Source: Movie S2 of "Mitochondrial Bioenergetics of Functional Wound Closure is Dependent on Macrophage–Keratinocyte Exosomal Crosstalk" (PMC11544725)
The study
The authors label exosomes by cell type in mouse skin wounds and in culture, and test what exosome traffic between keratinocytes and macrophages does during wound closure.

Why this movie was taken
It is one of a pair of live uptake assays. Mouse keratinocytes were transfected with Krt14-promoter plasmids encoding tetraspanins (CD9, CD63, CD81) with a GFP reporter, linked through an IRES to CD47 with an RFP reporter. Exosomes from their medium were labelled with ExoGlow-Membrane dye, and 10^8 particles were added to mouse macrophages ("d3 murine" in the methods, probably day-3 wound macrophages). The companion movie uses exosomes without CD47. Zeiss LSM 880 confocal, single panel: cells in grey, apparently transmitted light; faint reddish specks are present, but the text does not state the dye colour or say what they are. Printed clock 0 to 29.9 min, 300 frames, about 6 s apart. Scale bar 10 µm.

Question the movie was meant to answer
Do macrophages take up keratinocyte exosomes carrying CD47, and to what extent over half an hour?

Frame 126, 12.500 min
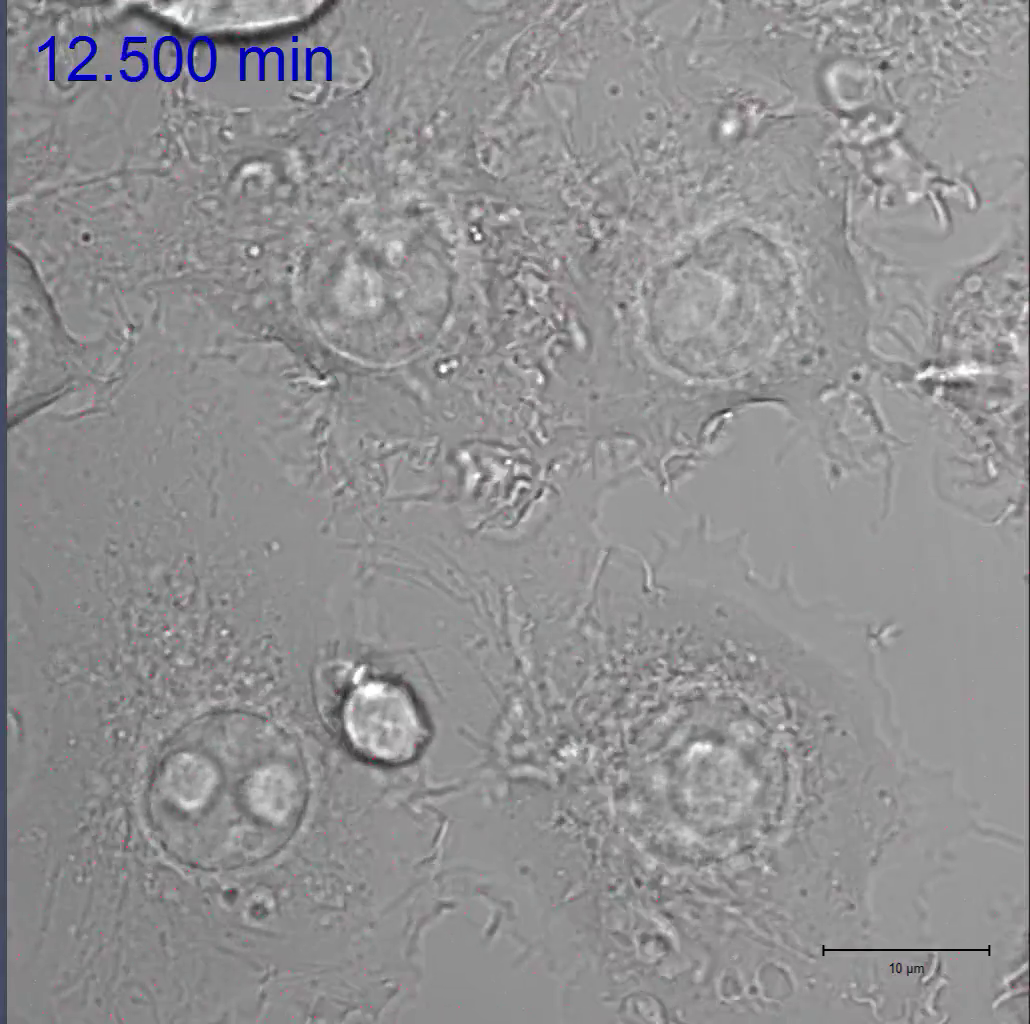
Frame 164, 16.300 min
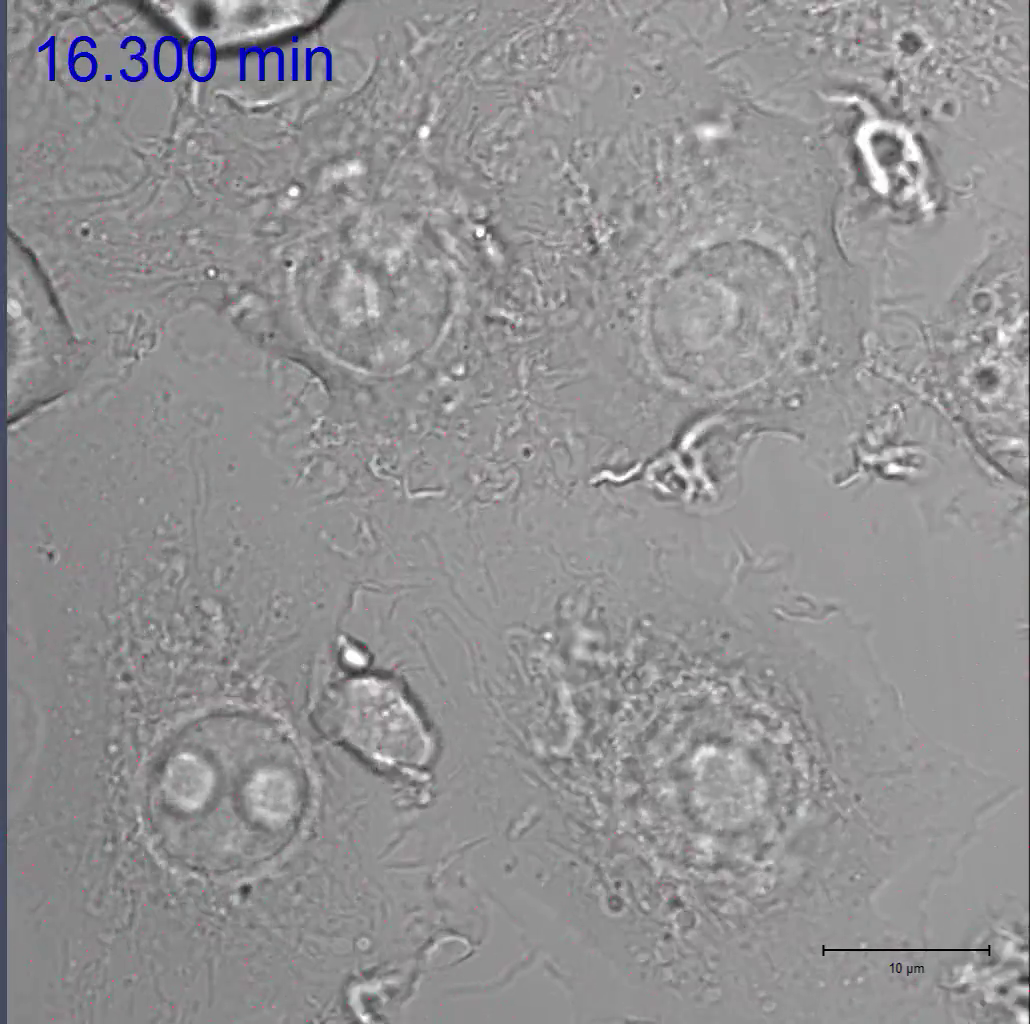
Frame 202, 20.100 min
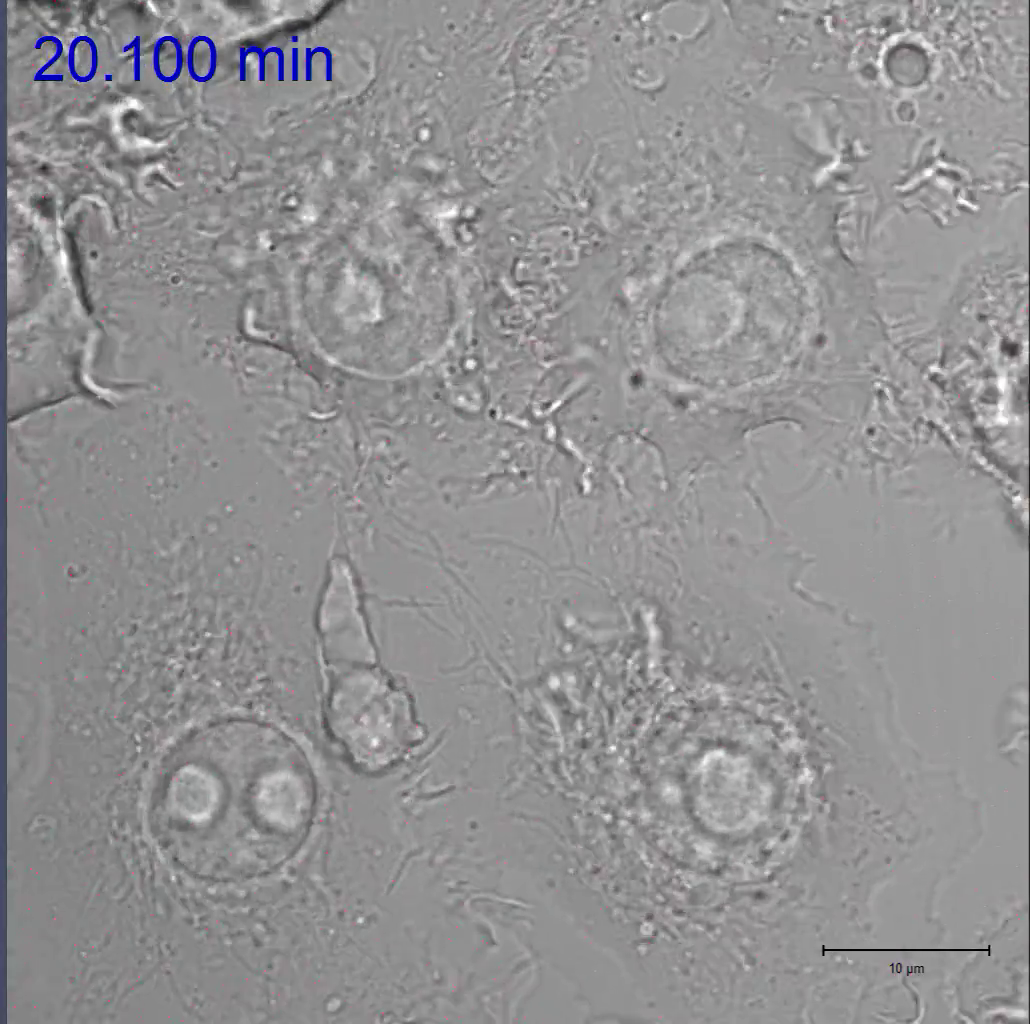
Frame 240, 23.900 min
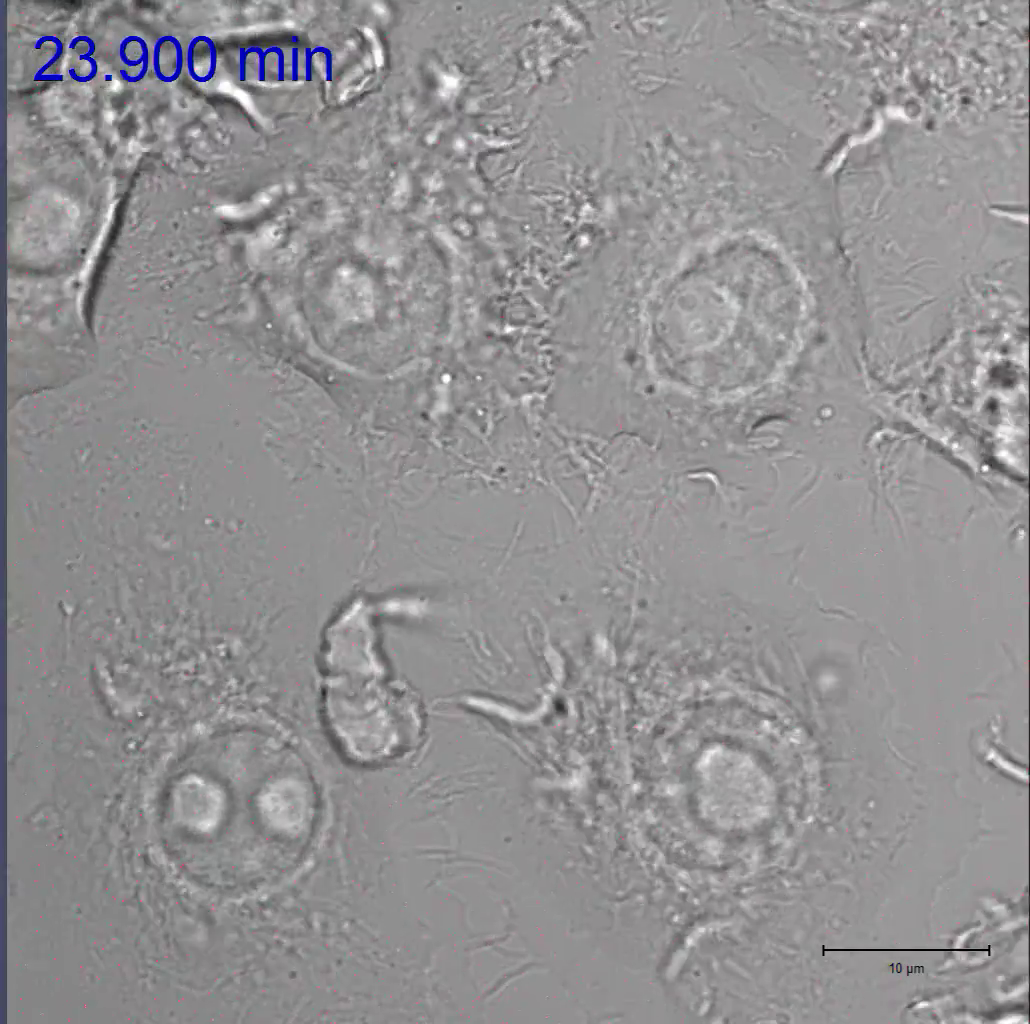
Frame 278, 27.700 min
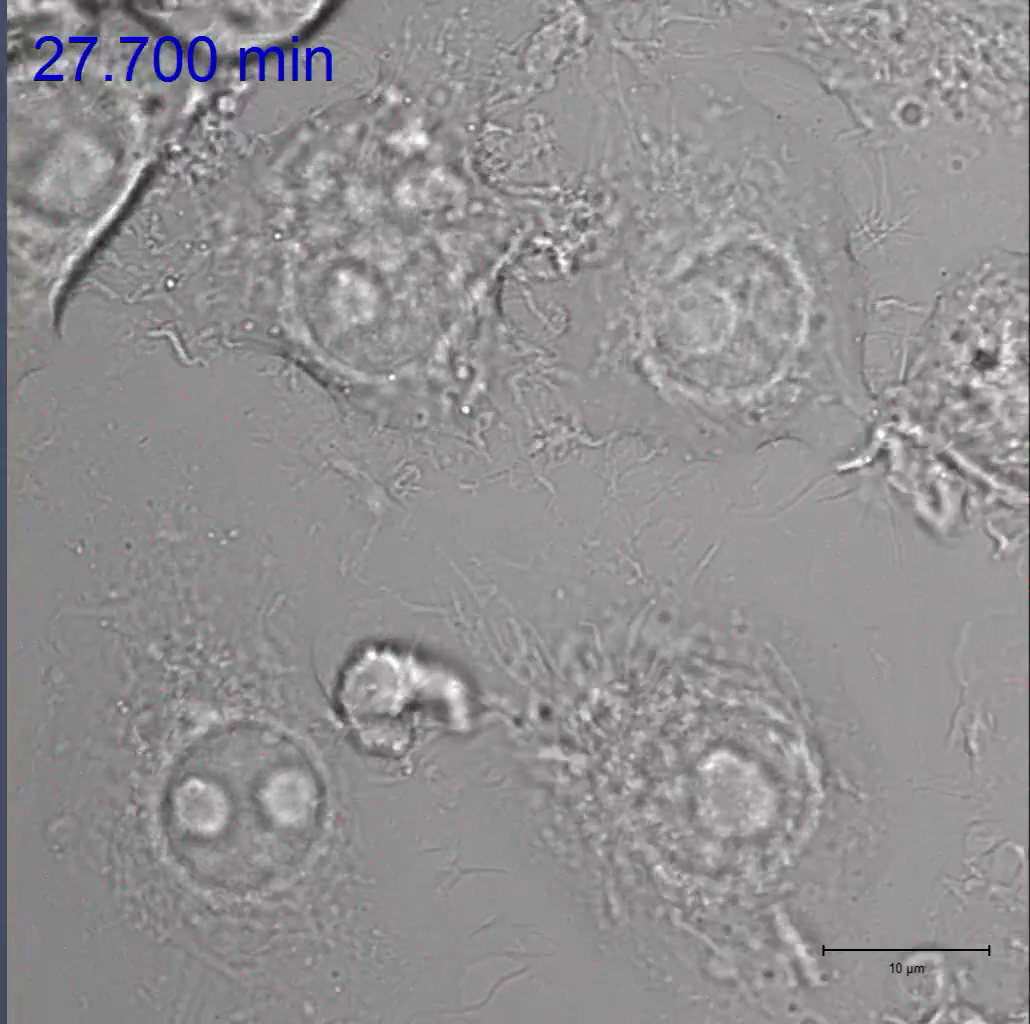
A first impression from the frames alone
The small body switches from blebbing to a long, ribbed process within about a minute. Seen: at 17.0 min the body carries one refractile round knob, and a separate curved fold stands beyond it toward the upper cell. By 17.9 min a ribbed process lies in roughly the same direction. From 18.7 to 22.2 min the process has serial narrow and wide segments, and a thin tip reaches near the upper cell's margin. The notes describe extension and retraction, but not the constrictions or the fold that came first. Inference: a bleb may convert into an actin- or microtubule-based protrusion, with rings of contraction making the segments. Alternatively the process may grow along, or fuse with, a neighbour's fold. Known: blebs can turn into actin-driven protrusions in other cells. No nucleus is discernible in this body, so it could be a small leukocyte, a cell fragment still able to contract, or a neighbour's protrusion.

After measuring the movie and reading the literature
A small body grows a process from a bleb
Between large macrophages, one granular body about 5 micrometres wide, with no visible nucleus, turned a blister into a long process within a minute, and two later bulges at the process's end slid back toward the body at about 2 micrometres per minute.

This is one body in one movie. No label marks actin, myosin, membrane or DNA, so the cause is untested.

Between two spread macrophages sits a granular body about 5.3 µm across with no visible nucleus. It blebs from early on; a bleb followed at frames 58-70 simply regressed. From frame 162 another knob grows over about 50 s to a clear sphere 3 µm wide. A mobile macrophage-type fold comes within about 1 µm of it at frame 171. One frame later the knob's top is peaked, and at frame 173 a stalk rises from it with the knob as its base. The first reader's observation is right: the switch starts within 6-12 s and the process is long within a minute. Whether the fold pulled it out cannot be settled at 6 s per frame. Folds overlie the stalk until about frame 182; then it stands free, reaching about 13 µm.

The reader asked whether the constrictions are fixed or travel. At frames 205-231 they travel toward the body: lagged correlation of width gives 1.8 µm/min at three lags, above a frame-shuffled control and recovered in synthetic tests, while the body shows almost no shift. Five features followed singly give 1.5-2.9 µm/min, with a follower that favours that direction. The waist at the body junction stays put, and neighbour nuclei hardly move. For the first ribs, frames 184-203, the same test failed, so their travel is not shown.

Two bulges were seen to appear at the process end within one frame, at 203-204 and 216-217, each leaving a waist at the old end. Only the first is in focus. Between them the process was being extended while older features moved back; after 217 nothing was added, so later motion also fits plain withdrawal. A second process at 249-262 began as a rod without a knob, so conversion from a knob holds for 1 of 2 processes. All was reabsorbed by about frame 290.

Repeated tip blebbing with cortex contraction is my preferred inference, at about 50%. Pulling by the fold, withdrawal, a dying cell's beaded string and focus effects remain.

The paper shows the body in Supplementary Figure S5C without comment. Consecutive blebs and rearward flow are known, as are blebbing leukocyte fragments. What is left is the segmented process with bulges moving back along it: a single new case of known behaviour. Next: DNA, membrane, actin and myosin labels in 3D at 1 s, in several bodies.

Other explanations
1. A macrophage fold touches the bleb and pulls it out or supplies the stalk (about 20%). FOR: fold about 1 µm away one frame before, contact at 172-173, overlap at 177-182. AGAINST: separate at 176; the process persists without an attached fold after 184; one earlier fold passage (86-98) had no such effect. 6 s sampling cannot exclude a brief pull.
2. Reeling-in of a beaded process (about 15%). FOR: everything moves bodyward, and after 217 nothing is added. AGAINST: between 203 and 217 the end stays near y 540-570 while a new bulge is added.
3. Apoptotic beaded protrusion (about 10%). FOR: long blebbing first, beads. AGAINST: one thick process, reabsorbed, no beads seen shed. No death marker was imaged.
4. Overlapping ruffles or focus change (about 5%). FOR: parts are out of focus, including the bulge at 217. AGAINST: two continuous edges and coherent motion in width and intensity not shared by the body.
Identity (small leukocyte, anucleate cytoplast, other fragment) cannot be decided.

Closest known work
NEAREST: PMC9337749 (opened in passages): bleb review. Same: cortex reforms in a bleb and a consecutive bleb can follow; filopodia favour bleb sites; rearward actin flow. Left as new: a slender segmented process on a small free body with bulges moving back along it.
PMC3782453 (opened in passages): Theileria-transformed macrophages extend filopodia-like processes that evolve into blebs. Differs: opposite order at the start, large infected cells in matrix.
PMC4552846 (opened): anucleate leukocyte fragments bleb often. Same: possible identity. Differs: no segmented process in passages read.
PMC6805013 (opened): processive serpentine blebbing in confined neutrophils; along a broad edge.
PMC4328143 (opened): stable-bleb cells, rearward cortical flow up to 150 µm/min; one large bleb.
PMC12148041 (opened): rearward actomyosin waves deform fly fat body cells; no front protrusions.
PMC4490561 (opened): beaded protrusions of dying monocytes; beads shed.
PMC13419584 (opened): neutrophil cytoplasts extend and contract in lung vessels.
PMC3989058 (opened): bleb/lamellipod switching review.
PMC3305346 (abstract only): rearward curvature waves in Dictyostelium, about 35 µm/min.
All opened papers were read in passages, not in full.

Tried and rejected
Splices or duplicates: none. Field drift as cause of the travel: too small. Travel at frames 184-203: not above shuffle, not claimed. A general bleb-to-process rule for this body: rejected, since the bleb followed at frames 58-70 regressed and the second process had no knob; blebs were not counted exhaustively. Dye loading of the body: mean red excess inconsistent, no claim. A matching body in Movie S1: only large round cells at the edge and a dark drifting clump. Fold fusion as the whole account: disfavoured, not excluded as trigger.

